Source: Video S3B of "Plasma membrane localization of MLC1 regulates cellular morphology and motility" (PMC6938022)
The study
MLC1 is a membrane protein found in astrocytes, and mutations in its gene cause a rare childhood disease of the brain's white matter (megalencephalic leukoencephalopathy with subcortical cysts). The authors change the amount or the location of MLC1 in COS-7 cells and in cultured mouse astrocytes, and examine cell shape, movement and the actin cytoskeleton.

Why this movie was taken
It is the knockdown half of a pair; the other movie shows astrocytes given a scrambled control shRNA. Here, primary astrocytes from the cortex of newborn C57BL/6 mice were transfected with a short hairpin RNA against Mlc1 (shMlc1) together with GFP-LifeAct. Green is GFP-LifeAct, a probe that binds filamentous actin. Single panel, live fluorescence imaging, 12 frames per hour (one every 5 min). The printed clock, read as hours:minutes, runs from 00:00 to 24:00. Scale bar 25 µm.

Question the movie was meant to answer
How do the shape, the edge and the actin of an astrocyte with reduced Mlc1 behave over a day, if they change at all?

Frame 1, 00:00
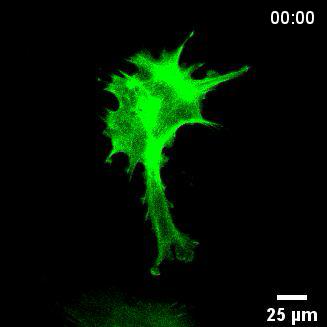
This is a cultured cortical astrocyte whose shape depends on its actin cortex: Arp2/3-branched networks push out lamellipodia and ruffles, bundled filaments support spikes and filopodia, and myosin II pulls against integrin adhesions to hold or retract the edge. MLC1 sits in the astrocyte membrane, and in the intact brain it is concentrated at contacts between astrocyte endfeet around vessels. The shRNA should lower it here, though no signal in the movie reports how far. GFP-LifeAct reports filamentous actin, so the test is whether the edge protrudes, ruffles or retracts differently from that of a control-shRNA cell.

At the start the astrocyte is already spread and polarised, about 200 µm long, with a broad body and one thick process that ends in a forked foot with small rounded, actin-edged lobes, probably ruffles. Tapering spikes project around the body, and the edge between them bows inward, as expected when a contractile cortex is pulled taut between adhesion points. A dense actin band lines the longest of these arcs and runs into the neck of the process. The saturated centre may partly reflect cell thickness and unbound probe. One frame cannot show which protrusions are growing or retracting, or attribute this shape to Mlc1 loss. A dimmer neighbour lies beyond the foot.

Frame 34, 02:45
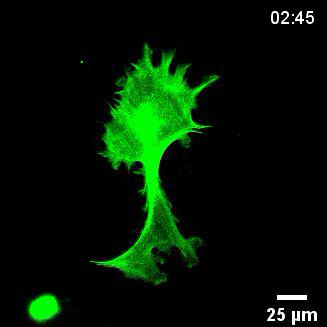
The astrocyte is building a second spread front at the end of its process while its body stays broad and remodels its edge. One arm of the foot sweeps outward about 50 µm, mostly by 01:50, then widens into a fan that partly fills the fork. Its ragged, shifting outer margin suggests branched-actin protrusion. The smooth inner edge gains a dense actin band curving from the neck to the new tip, probably an actomyosin bundle loaded as adhesions form there.

Around the body, the longest spike shortens by roughly 25 µm, a deep bay in the opposite edge fills, and spikes at the far end are replaced. The contractile arc beside the neck persists, with small ruffles coming and going along it. Reduced Mlc1 has therefore not frozen this edge, though only the control can show whether its dynamics differ.

The neighbour is still spread, with fibres, at 02:30. By 02:35 most of it has collapsed into a bright body trailing fibres on one side, and by 02:40 it is round. A collapse within about ten minutes suggests sudden loss of adhesion more than the usually slower rounding for mitosis, but neither is reported directly.

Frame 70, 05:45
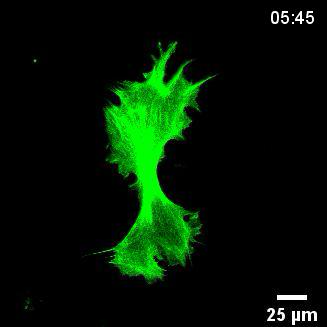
The astrocyte is redistributing its spread area, drawing in its body while widening its foot. The spike anchoring the long body arc pulls in roughly 15–20 µm between 03:00 and 03:05, probably because its adhesion gave way, and by 03:10–03:15 thin ruffling sheets already fill its place. The far body margin later recedes between spikes that stay outstretched, presumably held by surviving adhesions. Actin fibres now run lengthwise through the narrowed body, consistent with tension aligned along the cell axis. The bright core extends about 30 µm into the thickening neck, perhaps cytoplasm moving toward the foot.

Small ruffles fringe both neck flanks from about 03:10 and enlarge after 03:30. One side's withdraws by 05:15; the other's joins a broad sheet, and the fork largely fills. The foot's swept arm pulls back about 20 µm, leaving thin retraction fibres. The foot's outer margin gains little ground, so this is not yet clear migration, and the edge remains dynamic despite the knockdown.

The rounded neighbour shifts out of focus at 03:25 and is gone by 03:30, leaving fragments and no daughter cells. It probably lifted off, perhaps dying, rather than divided.

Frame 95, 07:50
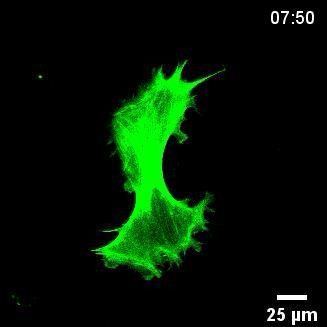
The astrocyte continues to shift spread area from body to foot, now with a shorter axis, as expected if contraction outpaces adhesion at the body while the foot gains new anchorage. The tallest far spike collapses by about 15 µm, mostly between 06:25 and 06:50, and the adjacent shoulder recedes as its cleft closes. The neighbouring long spike instead lengthens by about 10 µm, mostly by 06:35, so retraction is local rather than a general loss of grip.

The foot widens from roughly 75 to 100 µm, drawing out both corners while its outer margin hardly advances. Actin bundles now fan through it and line the margin near one corner, probably stress fibres and arcs loaded by new adhesions. Ruffles still turn over along its rim. The neck thickens from about 17 to 26 µm, but its bright core goes no deeper into the foot, so cytoplasm may be pooling there. This is reshaping rather than clear migration; the control is still needed to judge Mlc1's contribution.

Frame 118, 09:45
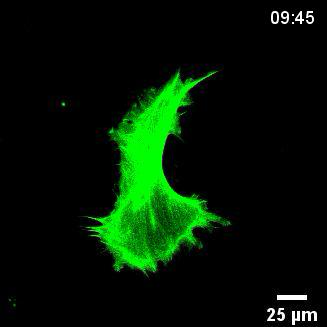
The astrocyte is now taking on a front-and-tail shape, as its far body tapers toward two anchored spikes and its neck broadens into the foot. The shorter far spikes merge or withdraw, the middle one shortens by several micrometres, and the shoulder beside them recedes. Lengthwise actin packs into the remaining strip, as expected if contraction gathers it behind surviving adhesions. New ruffles along that retreating flank, clearest from about 09:05, show it can still protrude.

The neck's narrowest part widens from about 26 to 34 µm, almost entirely on one side. Ruffles spread into that concave edge from about 08:30 and it fills in, probably by branched-actin protrusion that gained adhesions. The opposite arc barely moves, consistent with a stable contractile cable.

The foot stops widening: its neck-side corners are remodelled into several spikes on one side and a long projection on the other, while its outer margin gains no ground. Polarity alone is therefore not yet producing migration, and Mlc1's role remains unresolved.

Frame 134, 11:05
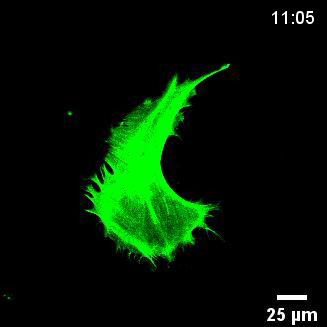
The astrocyte is redirecting its protrusion sideways: the neck's ruffling flank has filled out and the cell now resembles a crescent, so the earlier reading of the foot as its front no longer fits well. Ruffles fill the corner between neck and foot from about 10:00. After 10:25 new spikes project from this flank and the membrane advances around them, leaving slit-like gaps; spike adhesions probably anchor the advancing actin network. Mid-neck width rises from about 35 to 45 µm, while the opposite contractile arc barely moves.

The foot's outer margin meanwhile recedes by up to roughly 20 µm near one corner, leaving fine retraction fibres. Transient ruffles at the arc-side corner withdraw. A central actin bundle lengthens toward the margin, consistent with tension across the foot.

At the tail, one spike draws out about 11 µm as its neighbour shortens slightly. This knockdown cell can still repolarise, but it has not clearly migrated.

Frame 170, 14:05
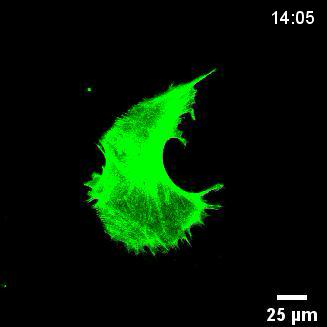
The astrocyte is compacting its long axis and rebuilding the mid-neck flank. The spiky edge there collapsed abruptly, by about 15 µm between 11:20 and 11:30, narrowing the neck to just under 40 µm, so I overstated how firmly those spikes anchored it. A thin sheet appeared on the foot side of the new bay by 11:30 and became a ruffle-edged fan by 11:35, probably Arp2/3-driven, which expanded by 12:05. It gradually gained actin and joined the cell body; mid-neck width recovered to nearly 50 µm, leaving a shallow bay.

The tail spike held until about 13:05, then shortened by roughly 15 µm, probably as its tip adhesion weakened. The adjoining body broadens and its dense lengthwise actin strip becomes less distinct. The foot's outer margin retreats up to about 10 µm, while its rim band and central bundle give way to finer, more dispersed fibres, suggesting redistributed tension; probe bleaching could contribute to the dimming.

The opposite arc keeps its mid-neck position but curves more tightly as its foot end shifts toward the body. A broad ruffle at that corner collapses into a persistent spike. Overall, the edge remodels without clear migration.

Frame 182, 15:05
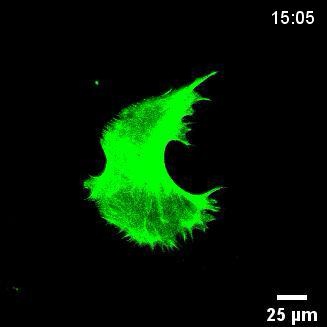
The astrocyte holds its crescent shape and steadies both sides of its neck, while local protrusion and slow retraction continue elsewhere. Mid-neck width stays near 47 µm and the long arc barely moves. The spike and ragged edge in the opposite bay withdraw, leaving a smooth second arc by 14:55 between the body corner and the compacted, formerly spiky fan. The taut inward curve suggests contractility now dominates there, with adhesions at both corners. LifeAct signal fills the dim patches beside this arc, so actin may be gathering there, although cell thickening is also possible.

The foot's outer margin recedes by roughly 5–8 µm on the fan side, leaving short spikes behind a denser actin rim, as expected if contraction compacts the cortex between surviving adhesions. At the arc-side corner, ruffles web the spikes around 14:15–14:25, withdraw, then return by 14:55. Small ruffles likewise turn over along the tail flank beside the arc. The tail tip has stopped its earlier marked retraction. This knockdown cell still protrudes, but does not migrate.

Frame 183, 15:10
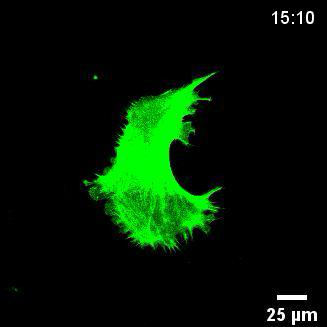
The astrocyte abruptly loses its hold at the body corner that anchored the second arc, and the body snaps inward. That corner withdraws about 15–18 µm within this single 5-minute interval, much faster than the slow recession before it, while the tail tip and the foot's outer margin stay nearly in place. Local adhesion failure under actomyosin tension is therefore likelier than general detachment. The smooth arc becomes a straighter, serrated edge with short spikes, probably retraction fibres on surviving contacts. My earlier reading of this flank as steadied was too strong.

The long opposite arc bows outward by about 4 µm at mid-neck, as expected if losing the opposing anchor relaxes tension across the neck. The remaining body looks more densely packed with LifeAct, from gathered actin or thickening.

Thin, faint sheets and small lobes now fringe the fan and adjoining foot margin, probably new branched-actin ruffles; a small web also spreads between tail-flank spikes. Protrusion thus continues alongside the collapse.

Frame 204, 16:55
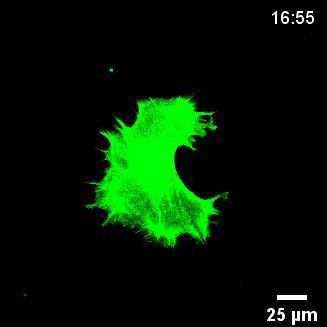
The astrocyte now rebuilds the flank that snapped back and then gives up its tail, ending shorter and broader. By 15:15, five minutes after the snap, ruffled lobes have already pushed out up to about 12 µm between the retraction spikes on that flank. They join the fan around a small gap, which shrinks after 16:00 and is filled by 16:40, so mid-neck width rises from about 45 to 56 µm. The snap therefore left this edge able to protrude almost at once, probably through new Arp2/3-driven networks laid over surviving contacts.

The long tail spike stays outstretched until about 16:00, loses roughly 18 µm by 16:20, and is a blunt end by 16:55. Tip adhesions probably failed under sustained contraction. The adjacent body edge recedes several micrometres, opening a curved notch beside the new flank.

The long arc persists through this exchange, while the foot's outer margin gains no clear ground. The cell has shortened from about 150 to 125 µm by trading tail for flank, which resembles local turnover more than migration.

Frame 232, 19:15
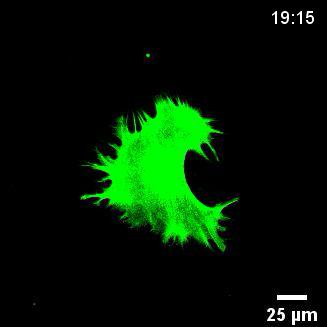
The astrocyte runs another protrusion-and-retraction cycle on its rebuilt flank and ends as a spiky crescent. Its edge there is first drawn into spikes; then, by 18:05, a thin, ruffle-edged sheet pushes several micrometres outward and bridges the notch beside the body, probably driven by Arp2/3. By 18:30 the sheet has broken into horns separated by bays, and by 18:50 it has withdrawn to slender spikes, some probably retraction fibres held by remaining adhesions. Contraction apparently outpaced adhesion maturation.

The body corner beside the notch recedes while the arc side fills out, its looped ruffles giving way to straighter spikes. The long arc moves outward most by 18:05, then partly returns, staying smooth as expected of a tensioned cable. The foot extends its arc-side corner along actin bundles as its fan-side margin recedes.

The cell ends about 8 µm toward the arc side, but possible field drift makes true migration uncertain. Reduced Mlc1 still has not stopped edge turnover.

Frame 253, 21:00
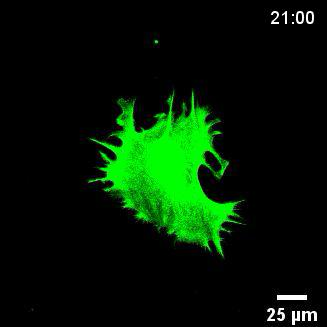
The astrocyte is rounding its crescent into a more compact form by filling the concave side while drawing in its body end and foot. The long arc moves outward about 11 µm, mostly by 20:10, while the opposite flank holds roughly its place. Neck width rises from about 60 to 75 µm, which field drift cannot explain. The arc stays smooth, as expected of a cable still under tension while the cortex behind it spreads; its earlier near-immobility was therefore not permanent.

The body end then snaps back: between 20:40 and 20:50 its margin withdraws about 15–18 µm while the tips of two tall spikes stay in place, so these spikes are probably retraction fibres on surviving contacts. Adhesion failure under tension again fits. By 20:45 a thin sheet is already advancing into the neighbouring bay, so protrusion restarts beside the retreat.

The slender flank spikes had given way to one prominent spike beside that bay, where a ruffled lobe grows after 20:25. Two spikes on the body side of the arc gain ruffled tips by 20:25, and by 21:00 a thin web joins them around a gap. The foot's fan-side margin retreats roughly 10 µm and straightens as its arc-side corner sprouts spikes.

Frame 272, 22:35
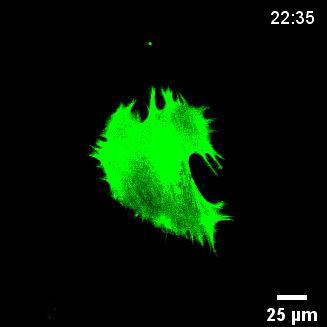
The astrocyte is consolidating its flank, turning a fringe of spikes into a broad, rounded front. By 21:50 the prominent ruffled spike has widened into a lobe continuous with the body. The gaps between neighbouring spikes then fill until only short tips protrude, probably as Arp2/3-driven sheet advances between adhesions. The bay beside it narrows from about 29 to 12 µm, and thin membrane reappears on its wall by 22:35.

The two tall body-end spikes thicken, draw closer together and slide about 15–20 µm toward the flank, well beyond the apparent drift of roughly 5 µm. They began as fibres left by the retreat, but fibres pinned to the dish should keep their tips in place. Their adhesions may be sliding or being replaced, or the tips may be held by an unlabelled neighbour that moves. On the arc side, the looped ruffles become short spikes and the web joining two spikes withdraws, so that bridge did not mature.

The arc stays smooth as fibres become clearer alongside it, consistent with tension between body and foot. The foot's corner tapers and its interior LifeAct dims, perhaps through thinning or actin redistribution. Neck width holds near 73 µm, so the cell reshapes without clear migration.

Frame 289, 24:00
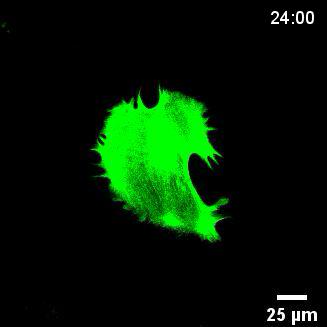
The astrocyte ends the day still sealing its flank into a continuous rounded front, while the foot's corner draws in. The flank lobe broadens behind a thin rim by about 22:50, and the bay beside it narrows from about 12 µm to a slit a few micrometres wide, probably through branched-actin protrusion. The neighbouring tall spike shortens and shifts further toward it, again hard to explain if its tip were pinned to the dish. The gap between the two tall spikes widens to about 16 µm, so one notch opens as another closes.

The body edge beyond them smooths, and the arc-side spikes shorten. The foot's longest corner spike retracts roughly 10 µm, mostly by 23:20, but fresh ruffles line the fan-side margin at the end. Lengthwise fibres stay visible in the foot and the arc persists, consistent with tension along the cell.

Over 24 hours, this knockdown astrocyte became shorter and much broader with only a modest change in spread area, so it rearranged its attachment rather than shrinking, and it did not clearly migrate. Its edge kept turning over, but only control cells could attribute its behaviour to Mlc1 loss.

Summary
This cultured astrocyte sets its shape by balancing three processes: actin-driven protrusion, probably Arp2/3-based at ruffles and sheets; likely myosin-driven contraction along bundles and arcs; and adhesions that hold or release the edge. GFP-LifeAct shows the filaments, but myosin and adhesions are inferred. The cell began about 200 µm long, with a broad body, a thin neck and a forked foot (00:00). By 07:50 it had moved spread area from body to foot, which became a fan crossed by actin bundles. Between 08:30 and 15:05 ruffling filled one flank of the neck, with one abrupt collapse and regrowth at 11:20–12:05, while the opposite arc stayed smooth, giving a crescent. At 15:10 a body corner snapped inward, probably through adhesion failure; that flank was protruding again by 15:15, and the tail spike withdrew by 16:55. Further sheet-and-spike cycles followed (to 19:15), the body end snapped back at 20:40–20:50, and flank lobes then filled in (to 24:00). The cell ended roughly 130 µm long, or about 145 µm with its spikes. Its neck had widened from about 13 to 73 µm, while its spread area changed only modestly (about 8,300 to 9,300 µm²). It rearranged its attachment without clear migration.

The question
Partly. The movie shows clearly how this one shMlc1 astrocyte behaves: its shape changes greatly, from elongated to compact (00:00, 07:50, 15:05, 24:00). Its edge remains active throughout, with ruffles, sheets and spikes forming and withdrawing over minutes to hours (10:00–12:05, 17:00–19:15). Its actin shifts between lengthwise fibres, rim bands, spikes and a long-lived arc. The scrambled-control movie also follows one main astrocyte, larger in area (roughly 14,000 µm²), which keeps a broad body and trails long thin fibres. Per length of edge, both cells gain and lose a similar amount, roughly 1.3–1.6 µm in an hour. So edge turnover does not obviously separate the pair, but one cell each cannot establish an effect or its absence, and knockdown is not reported in the images. Saturation, thickness and probe level prevent conclusions about total actin, and Lifeact itself can alter stress fibres in a dose-dependent way (PMC6397297).

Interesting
1. A smooth concave arc persists from about 07:50 to 24:00 while the opposite flank turns over. It may be a contractile cable that suppresses protrusion locally; in epithelial colonies, concave edges assemble actin cables (PMC10482382). The persistence is clear; the mechanism is a moderately confident guess. Laser cutting, myosin II imaging or mild blebbistatin would test it.

2. Abrupt withdrawals of about 15 µm or more, each within five to ten minutes, recur at different edges (03:05, 11:20–11:30, 15:10, 20:40–20:50), and new ruffles or sheets appear there or beside them within about ten minutes. Tension release, or old contacts left behind, might promote new protrusion. The sequence is clear in these four cases, but this edge ruffles often anyway, so cause is not shown. Imaging paxillin and a Rac sensor across many retractions, in control and shMlc1 cells, would test it; MLC1 rescue would check specificity.

3. Two tall spikes left by the 20:40–20:50 retreat first keep their tips in place, then thicken and slide about 15–20 µm toward the flank by 22:35, beyond the apparent drift; one continues by 24:00. Their adhesions may slide or be replaced, or their tips may be held by an unlabelled moving cell. Confidence is low to moderate, because drift is only estimated. Fiducial beads with adhesion and fascin or myosin X markers, plus phase contrast to show unlabelled neighbours, would distinguish these.

